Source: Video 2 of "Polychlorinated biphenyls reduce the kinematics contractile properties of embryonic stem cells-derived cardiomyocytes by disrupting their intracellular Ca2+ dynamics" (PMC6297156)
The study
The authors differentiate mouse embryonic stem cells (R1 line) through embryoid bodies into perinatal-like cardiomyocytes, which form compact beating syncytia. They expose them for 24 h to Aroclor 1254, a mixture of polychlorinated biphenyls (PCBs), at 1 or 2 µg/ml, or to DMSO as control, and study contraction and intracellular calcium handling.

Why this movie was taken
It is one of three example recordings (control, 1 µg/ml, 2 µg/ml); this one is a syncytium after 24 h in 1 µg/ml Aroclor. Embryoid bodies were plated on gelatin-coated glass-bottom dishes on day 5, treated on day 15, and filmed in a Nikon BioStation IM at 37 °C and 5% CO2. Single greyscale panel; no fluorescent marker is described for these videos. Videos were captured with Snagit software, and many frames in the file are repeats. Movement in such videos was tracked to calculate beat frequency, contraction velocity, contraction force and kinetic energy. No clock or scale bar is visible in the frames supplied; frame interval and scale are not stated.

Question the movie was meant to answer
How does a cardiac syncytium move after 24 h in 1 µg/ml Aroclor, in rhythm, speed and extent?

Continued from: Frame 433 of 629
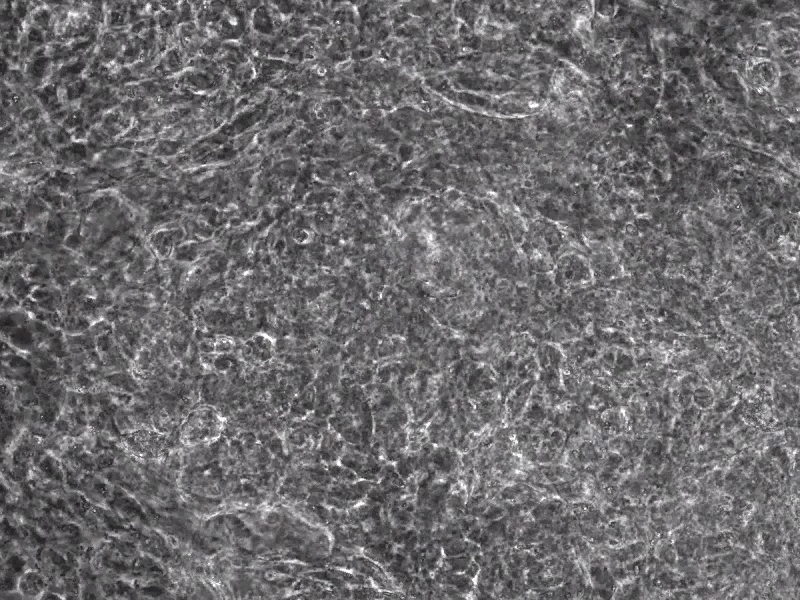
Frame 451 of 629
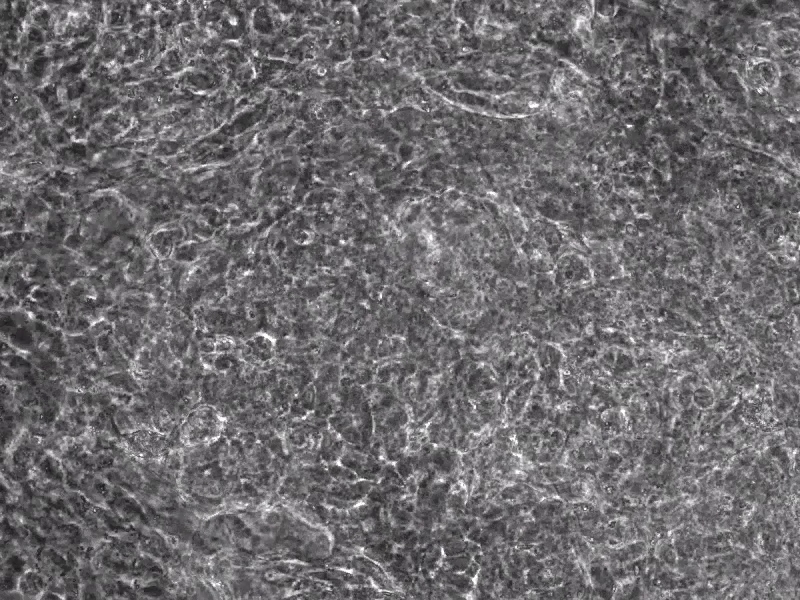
The syncytium fires another full beat and has almost finished relaxing in the current frame. Its cells rest through 445, are about seven-tenths of the way into the contraction at 447, and are fully shortened at 449. The small rounded cell dips toward the zone beside the central mound and loses its bright rim, the bright-edged pair and larger rounded cell move toward it too, the left member of the pair loses its internal bands, and the border of the tissue beneath the larger rounded cell sharpens. By 451 about a tenth of the displacement is left and the small cell's rim is still slightly dim. This resembles the late recovery at 411, so a short lag in tissue height or tilt probably follows the main recoil as calcium falls and the last cross-bridges detach.

At 447 the tissue beyond the central mound is less advanced than the pair, so shortening seems to start in the patch and reach distant tissue slightly later. The beat comes about 20 frames after the one near 429, keeping the rhythm near-regular. The same patch is recruited, without visible contracture.

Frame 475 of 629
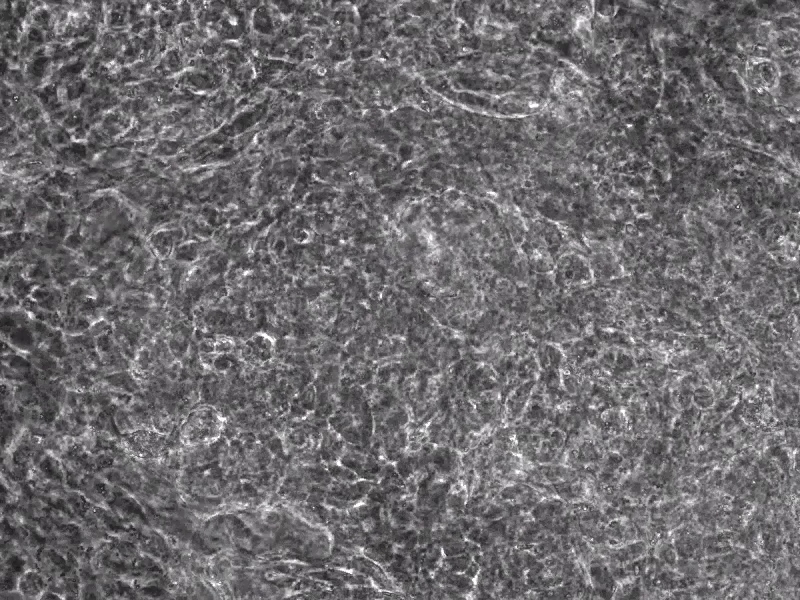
The syncytium fires one more beat and relaxes fully. Its cells have finished recovering from the last beat by 457, rest through 464, are shortened at 468–469, are nearly home by 471 and quiet through 475. In the shortened view the small rounded cell dips and its rim dims, the left member of the bright-edged pair loses its internal bands, and the tissue border below the larger rounded cell sharpens. The pair and the larger rounded cell travel about half as far as the small cell or less, toward the same zone beside the central mound, so the same patch is recruited in much the same way as at 448.

This beat is again 20 frames after the last, one pacemaker cycle. The large movement fits within about four frames, leaving most of the cycle for rest; calcium is probably removed well before the next impulse, with no visible contracture. The shorter spacing of about 16 frames before 295 stands out against these 20-frame cycles, but whether that is the pacemaker or uneven capture cannot be told here.

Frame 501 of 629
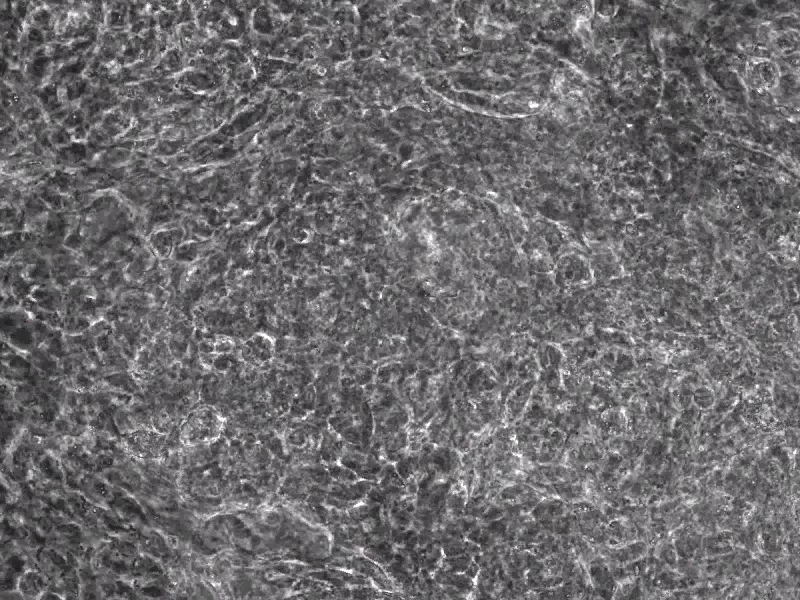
The syncytium fires another beat and relaxes quickly. Its cells rest at 483 and 485 and are displaced at 489–490, nearly home by 492 and quiet from 497 to 501. The small rounded cell has dipped toward the zone beside the central mound and its rim fades, and the elongated cells beside it lose their usual outlines. They are displaced by a little over half of a full beat, while the larger rounded cell below has about a third of its full displacement. Those are the proportions of recoil, so the peak probably passed just before this view and the beat need not be weaker. Most recoil within two frames suggests that calcium was already falling and cross-bridges were detaching quickly.

The beats near 429, 449, 469 and 489 are about 20 frames apart, so the pacemaker runs near-regularly in this part of the recording. Slowing cannot be claimed, because sampling leaves an uncertainty of one or two frames around each peak. The patch still returns to its resting position, with no visible contracture.

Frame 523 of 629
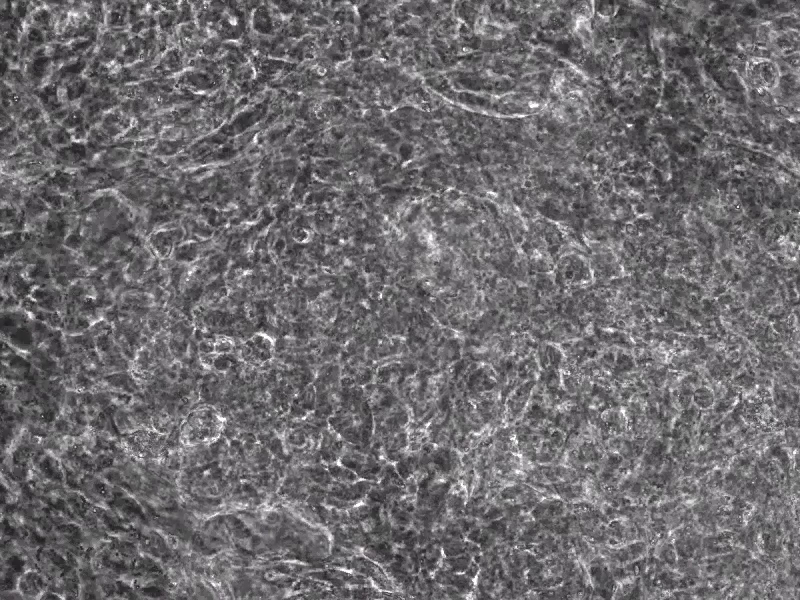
The syncytium rests for most of this interval but fires one beat near frame 507. There the small rounded cell and the elongated cells above it are displaced by just under half of a full beat toward the zone beside the central mound, and the small cell's rim is dimmed. The larger rounded cell is displaced by little more than a quarter of its full travel, so the view probably catches recoil after a peak that fell between captured frames. About an eighth of the displacement remains at 509, and the cells are home again through 523, with the small cell's rim bright and the bright-edged pair at its resting outline.

The beat comes about 18 frames after the one near 489, so the pacemaker keeps its near-regular rhythm without a pause. A smaller calcium release could also give a reduced excursion, but the uneven recovery fits a normal beat sampled late. In the quiet views calcium is probably low enough to keep the myofilaments off, while elastic neighbours and matrix hold the passive length, with no contracture building up.

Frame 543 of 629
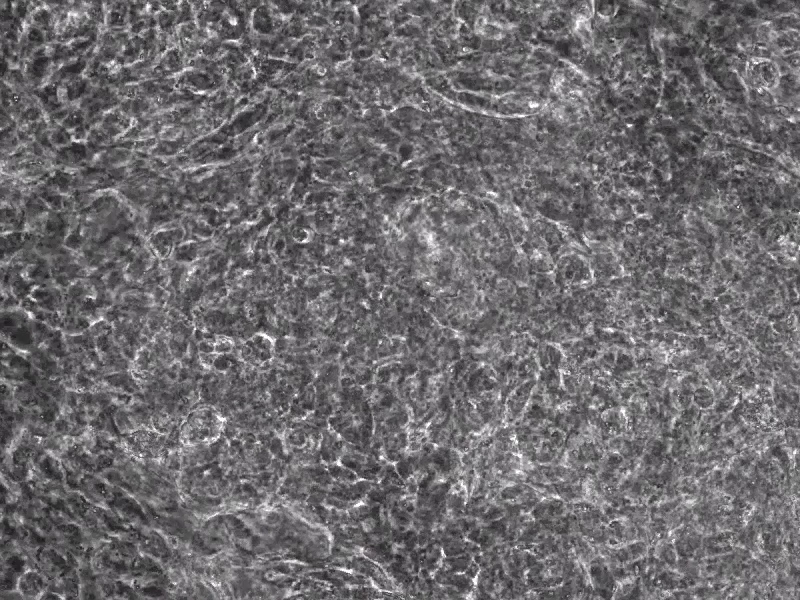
The syncytium fires another strong beat and recoils almost fully within four frames. Its cells are at rest at 523, clearly shortened at 525–526, nearly home by 529–530 and quiet through 543. In the shortened view the small rounded cell dips by about half its width and its rim fades, the right member of the bright-edged pair loses its lower outline, the larger rounded cell below looks rounder and is drawn toward the pair, and the tissue border beneath it sharpens. This resembles the strong view at 295, so the patch has kept much the same visible excursion late in the recording. About a quarter of the displacement is still left at 527, in the elongated cells and small cell more than in the larger rounded cell. Calcium is probably still released and cleared well enough for full relaxation, with no visible fatigue or contracture.

The beat comes about 18 frames after the one near 507. The three cycles since 469 average about 19 frames, so the earlier run of 20-frame cycles was mild variation or sampling rather than slowing.

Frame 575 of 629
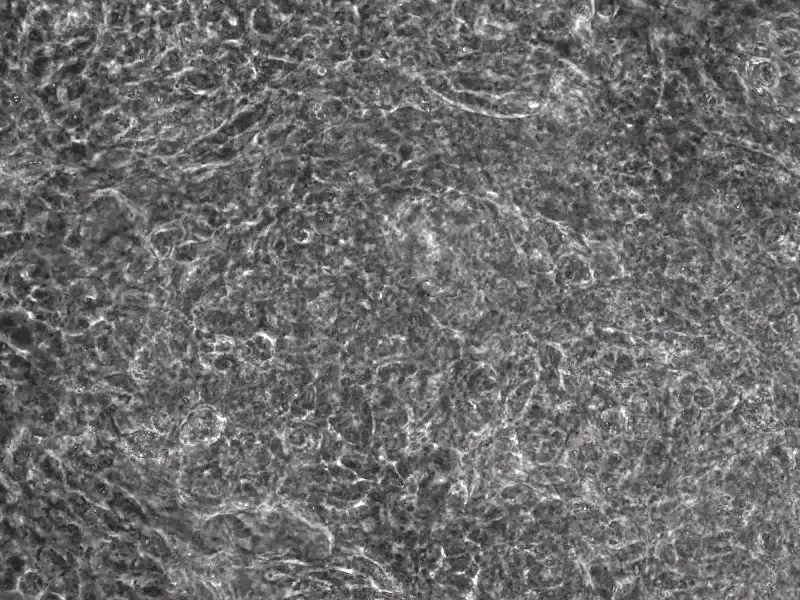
The syncytium fires two more strong beats, near frames 545 and 565, and relaxes fully after each. At 545 the displacement is already about four-fifths of the largest beats and a quarter of it is left at 547. The cells then rest through 561–563, are clearly shortened at 564–565, nearly home by 567–568 and quiet through 575. The small rounded cell dips and its rim fades, the bright-edged pair loses part of its lower outlines, the pair and the larger rounded cell are drawn toward the zone beside the central mound, and the tissue border below the larger rounded cell sharpens, much as at 526. The same patch is therefore activated with a similar pull. Shortening takes under three frames and most recoil two to four, too coarsely sampled to say which is faster.

The beats near 525, 545 and 565 are about 20 frames apart. The ten cycles since 371 average about 19 frames, close to the earlier ones. This favours a stable pacemaker without clear slowing, and calcium removal that still permits full mechanical relaxation.

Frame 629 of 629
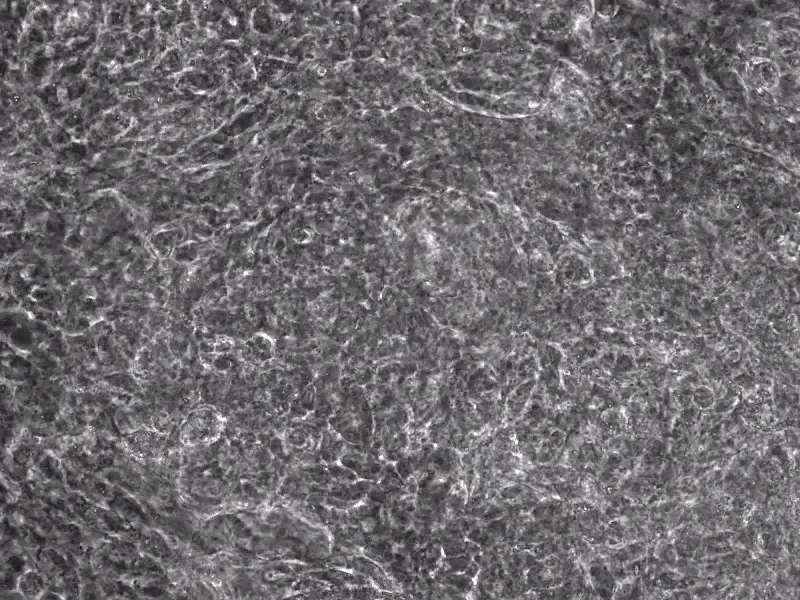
The syncytium fires three more strong beats, near frames 585, 603 and 621, and ends the recording fully relaxed. Each time the small rounded cell dips by about half its width and loses its bright rim, the bright-edged pair loses internal bands and lower outline, the pair and the larger rounded cell converge with it on the zone beside the central mound, and the tissue border below the larger rounded cell sharpens. The last beat is home by 625 and quiet through 629.

The first two beats are also caught while shortening, at 583 and 601. There the pair and small cell have gone a third to a half of the way while the tissue beyond the central mound lags. The patch thus shortens from within and its pull reaches distant tissue slightly later, all inside about four frames. Fast gap-junction conduction probably helps, but elastic delay could give the same order.

The cycles take 18–20 frames, as before, and these excursions are among the largest in the recording. The movie thus favours a near-regular, brief, mainly regional beat with no visible fatigue or contracture. Subtle calcium leak remains possible, and any Aroclor effect needs a matched control and a real time scale.

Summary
The syncytium behaves as a spontaneously paced, electrically coupled patch that shortens, pulls on its surroundings and springs back. Presumably each impulse releases calcium, the myofilaments shorten, and calcium removal lets the tissue relax; calcium itself is not seen. The patch left of the central mound beats 34 times, from near frame 3 to near frame 621, averaging 18.7 frames per cycle, with no dropped beat or pause.

In each full beat the tissue converges on a zone between the bright-edged pair and the mound. The elongated cells above the small rounded cell move furthest, the small cell by about half its own width, and the pair and larger rounded cell about half as far or less. The tissue inside the patch is squeezed by roughly 4–10% in area while a rim outside it is stretched, so active shortening is probably inside and the rim passive. Strong beats recur from early to late, for example at 77, 169, 263, 449, 565 and 603. Most recoil is over in two frames. The resting position hardly changes from frame 19 to 629, with no visible contracture.

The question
The movie answers this partly. Rhythm is the clearest part: after 24 h in 1 µg/ml Aroclor, this syncytium beats near-regularly, with cycles of roughly 15–21 frames. Speed is only bounded: shortening takes about two to four frames and most recoil two to four. Extent is greatest in the left-central patch; about a third of the field moves by at least a fifth of the largest displacement, and the mound and tissue beyond it are dragged back slightly.

The control recording beats about every 7.7 frames, and the 2 µg/ml one about every 17. If all were captured at one frame rate, both treated syncytia beat at less than half the control's rate, with no dose order between them. Movement is largest in the control and smallest at 2 µg/ml. These are single recordings of different syncytia, without stated frame interval or scale, so they suggest slower and smaller beating with Aroclor but cannot establish it, nor give beats per minute, velocity or force.

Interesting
1. The patch beats faster for three cycles, about 16 frames each between 247 and 295, against 18–21 elsewhere. This could be pacemaker variability or a brief shift in the leading site. I am fairly sure of the spacing but less sure it is biological, because screen capture may drop frames. Original timestamped video with voltage imaging would test it.

2. Some beats look faint, near 115, 133, 229, 351 and 429. In these the elongated cells and small cell are still displaced while the larger rounded cell has nearly recovered, the same pattern seen two frames after strong beats. They are therefore probably normal beats caught late in recoil, and full-sized beats follow soon after. Smaller calcium release is less likely but not excluded. High-speed calcium and motion imaging together would decide.

3. Regions do not move in step. Early in shortening, as at 149, 187, 583 and 601, the bright-edged pair leads and tissue beyond the mound lags; in recoil, the elongated cells recover last. A travelling impulse, longer contraction in some cells, or elastic and viscous delay could each cause this. I am moderately sure of the order but not its cause. Part of the slow final creep home comes in steps shared by the whole field, so video compression probably contributes to it. Voltage mapping and a myosin inhibitor could separate these.

